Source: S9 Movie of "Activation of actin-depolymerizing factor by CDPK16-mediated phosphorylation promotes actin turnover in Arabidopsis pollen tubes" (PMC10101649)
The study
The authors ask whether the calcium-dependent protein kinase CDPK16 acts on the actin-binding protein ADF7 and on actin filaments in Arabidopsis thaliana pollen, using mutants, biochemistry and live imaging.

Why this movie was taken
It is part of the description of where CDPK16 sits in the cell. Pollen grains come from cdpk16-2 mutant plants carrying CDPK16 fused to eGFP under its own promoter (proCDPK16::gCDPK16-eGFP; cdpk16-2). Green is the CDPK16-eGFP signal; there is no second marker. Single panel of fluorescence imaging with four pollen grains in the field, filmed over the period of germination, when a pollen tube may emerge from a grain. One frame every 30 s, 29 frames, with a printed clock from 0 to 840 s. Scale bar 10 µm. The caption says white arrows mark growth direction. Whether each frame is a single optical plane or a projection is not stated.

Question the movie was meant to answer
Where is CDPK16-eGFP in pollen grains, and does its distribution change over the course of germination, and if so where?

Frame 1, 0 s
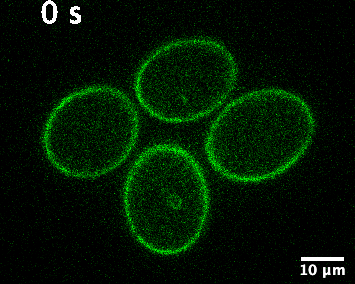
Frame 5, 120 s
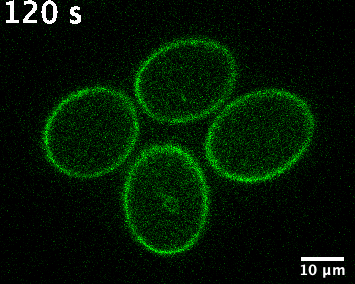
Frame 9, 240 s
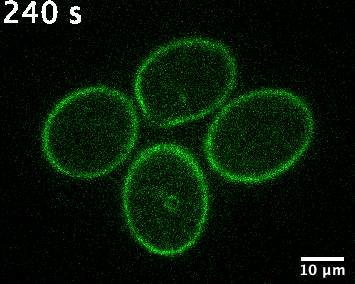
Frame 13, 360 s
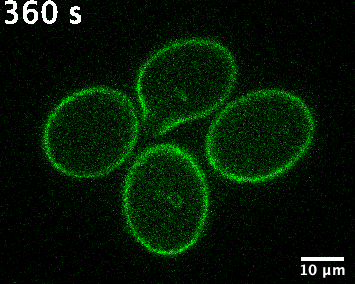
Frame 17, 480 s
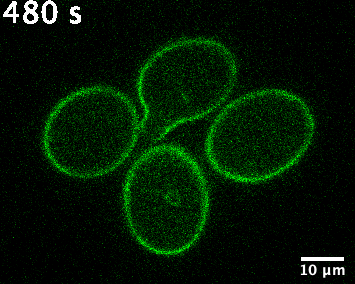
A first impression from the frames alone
CDPK16-eGFP thins at the exit site before the bulge appears. Frames: between 60 and 120 s a short stretch of rim loses about a third of its peak signal while both sides hold and the outline moves by no more than half a micrometre. The bulge appears at that site from 150 s, and the gap in label widens to 240 s. Inference: a future exit site marked by loss of a peripheral kinase, not by a cap, is unexpected if CDPK16 acts as a local calcium-linked trigger there. Unlabelled membrane may be inserted before the wall yields, the kinase may be released or removed by endocytosis, or an autofluorescent outer wall may be thinning or splitting. Membrane tilting out of the plane is the main dull alternative.

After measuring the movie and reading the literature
Kinase label fades where pollen tube will exit
In the one pollen grain seen to germinate, a kinase that lines the cell edge fades where the tube will emerge, at about the time that edge begins to move outwards; whether it fades first cannot be settled from this movie.

What this movie cannot settle comes first. The claim that the kinase fades before the bulge needs more germinating grains, a membrane marker, depth and grains without eGFP. None is available: the evidence is 1 of 1 germinating grain, and the proposed lead is one 30 s frame.

The fading itself is real. CDPK16-eGFP, a calcium-dependent kinase, outlines four grains; only the uppermost germinates. At its later exit site the rim starts as bright as its surroundings, then its peak falls from 140 to about 100 at 90 s and 70 at 150 s while both flanks hold. Relative to the flanks, the signal at 90 s is about 0.55 of its start; the lowest value in 88 overlapping windows on three non-germinating grains was 0.74. Elsewhere on the same grain the lowest of 23 windows was 0.83. At 60 s the drop lies within the first of these controls.

The order is not secure. Movement is clear at 120 s, earlier than the first reader saw, and a small shift of about 0.1-0.2 µm may exist at 90 s. Resampling put the fading first in 42-91% of trials for one window but 11-91% for another, depending on thresholds.

Nor is it certain that label is lost. At 90 s the rim is dimmer without being broader, and two integrals are low. From 120 s the rim broadens and the fitted integral climbs back to its starting range, as tilted or blurred membrane would do, whereas the direct integral stays low. I favour a real local fall (about 60%) over tilt or bulging out of plane (about 30%). An outer-wall glow is unlikely because the bright rim continues into the tube flanks. By geometry, stretching adds too little area to explain the fall (inference). Membrane insertion, endocytosis and release remain untested.

The source paper already states that the signal is reduced at the germination aperture at the onset of germination. Its figure skips from 0 to 150 s, and I found no size or timing in the passages read. Mutants without the kinase germinate faster early on, so loss at the exit does not contradict its genetics.

The nearest outside precedent is REN4, whose excluded patch predicts a new growth direction in pollen tubes; ROPGEFs do the opposite and gather at the exit before emergence. What remains new is a measured size and a possible 30 s lead in one grain. The established part is the authors' own.

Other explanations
1. Tilt, blur or bulging out of plane first (about 30%). FOR: apparently one plane; from 120 s the rim broadens while fitted integral returns towards its start. AGAINST: at 90 s dim without broadening; direct integral stays low. Not excluded; it would also undo the claimed order.
2. Autofluorescent outer wall thinning or splitting (about 5%). AGAINST: rim runs unbroken into the tube flanks, and the left rim moves inward by up to about 1 µm. Wild-type autofluorescence was negligible relative to eGFP in another study, on another microscope. No eGFP-free control here.
3. Noise, drift, bleaching or focus of the whole field (under 5%). AGAINST: persists over frames, flanks and other grains hold.
4. Dilution by stretch alone (under 5%): geometry gives far too little area (inference).
A large local release into cytoplasm is not seen: interior beside the site 39, 33, 33, 38, 37, 32, a weak test.

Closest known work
Nearest: PMC10101649 (source, opened): same loss at the aperture, in words. Left over: its size and a possible lead of about one frame.
PMC6030205, REN4 (opened): peripheral pollen protein excluded from the growing apex; exclusion 'immediately followed by rapid growth', the excluded region 'predicts the new growth direction', and label is concentrated flanking the emerging tube. Same kind of event; differs in protein and in being timed in reorienting tubes, not at grain exit.
PMC7224221, AHA6/8/9 (opened): pumps excluded from the tube apex; timing at germination not described in the passages read.
PMC12043234, ROPGEFs (opened): accumulate in a 3-6 µm domain at the future site before emergence; similar domain size, opposite sign.
PMC5225640, SEC3A (opened) and PMC4404733, ARO1/F-actin (opened): secretory or polarity markers gather or polarise before shape change.
PMC8838988, PiCDPK1 (opened): a pollen CDPK tied to tube polarity; no exit-site loss in the passages read.

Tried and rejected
Drift, repeated frames and whole-field brightness change: rejected. Onset at 60 s: inside the other-grain null. Pre-existing dim aperture: rejected. Firm lead over movement: tested by bootstrap and not upheld across thresholds and windows. Persistent loss of integrated label: two measures disagree. Fits at 126-134 deg are unstable from about 210 s (amplitudes near 0). S10 upper-rim values near the tip are spoiled in some frames by overlaid marks; only apex and lower rim used. Label closing round the tip after about 720 s was seen but not measured, because it touches the lowest grain.

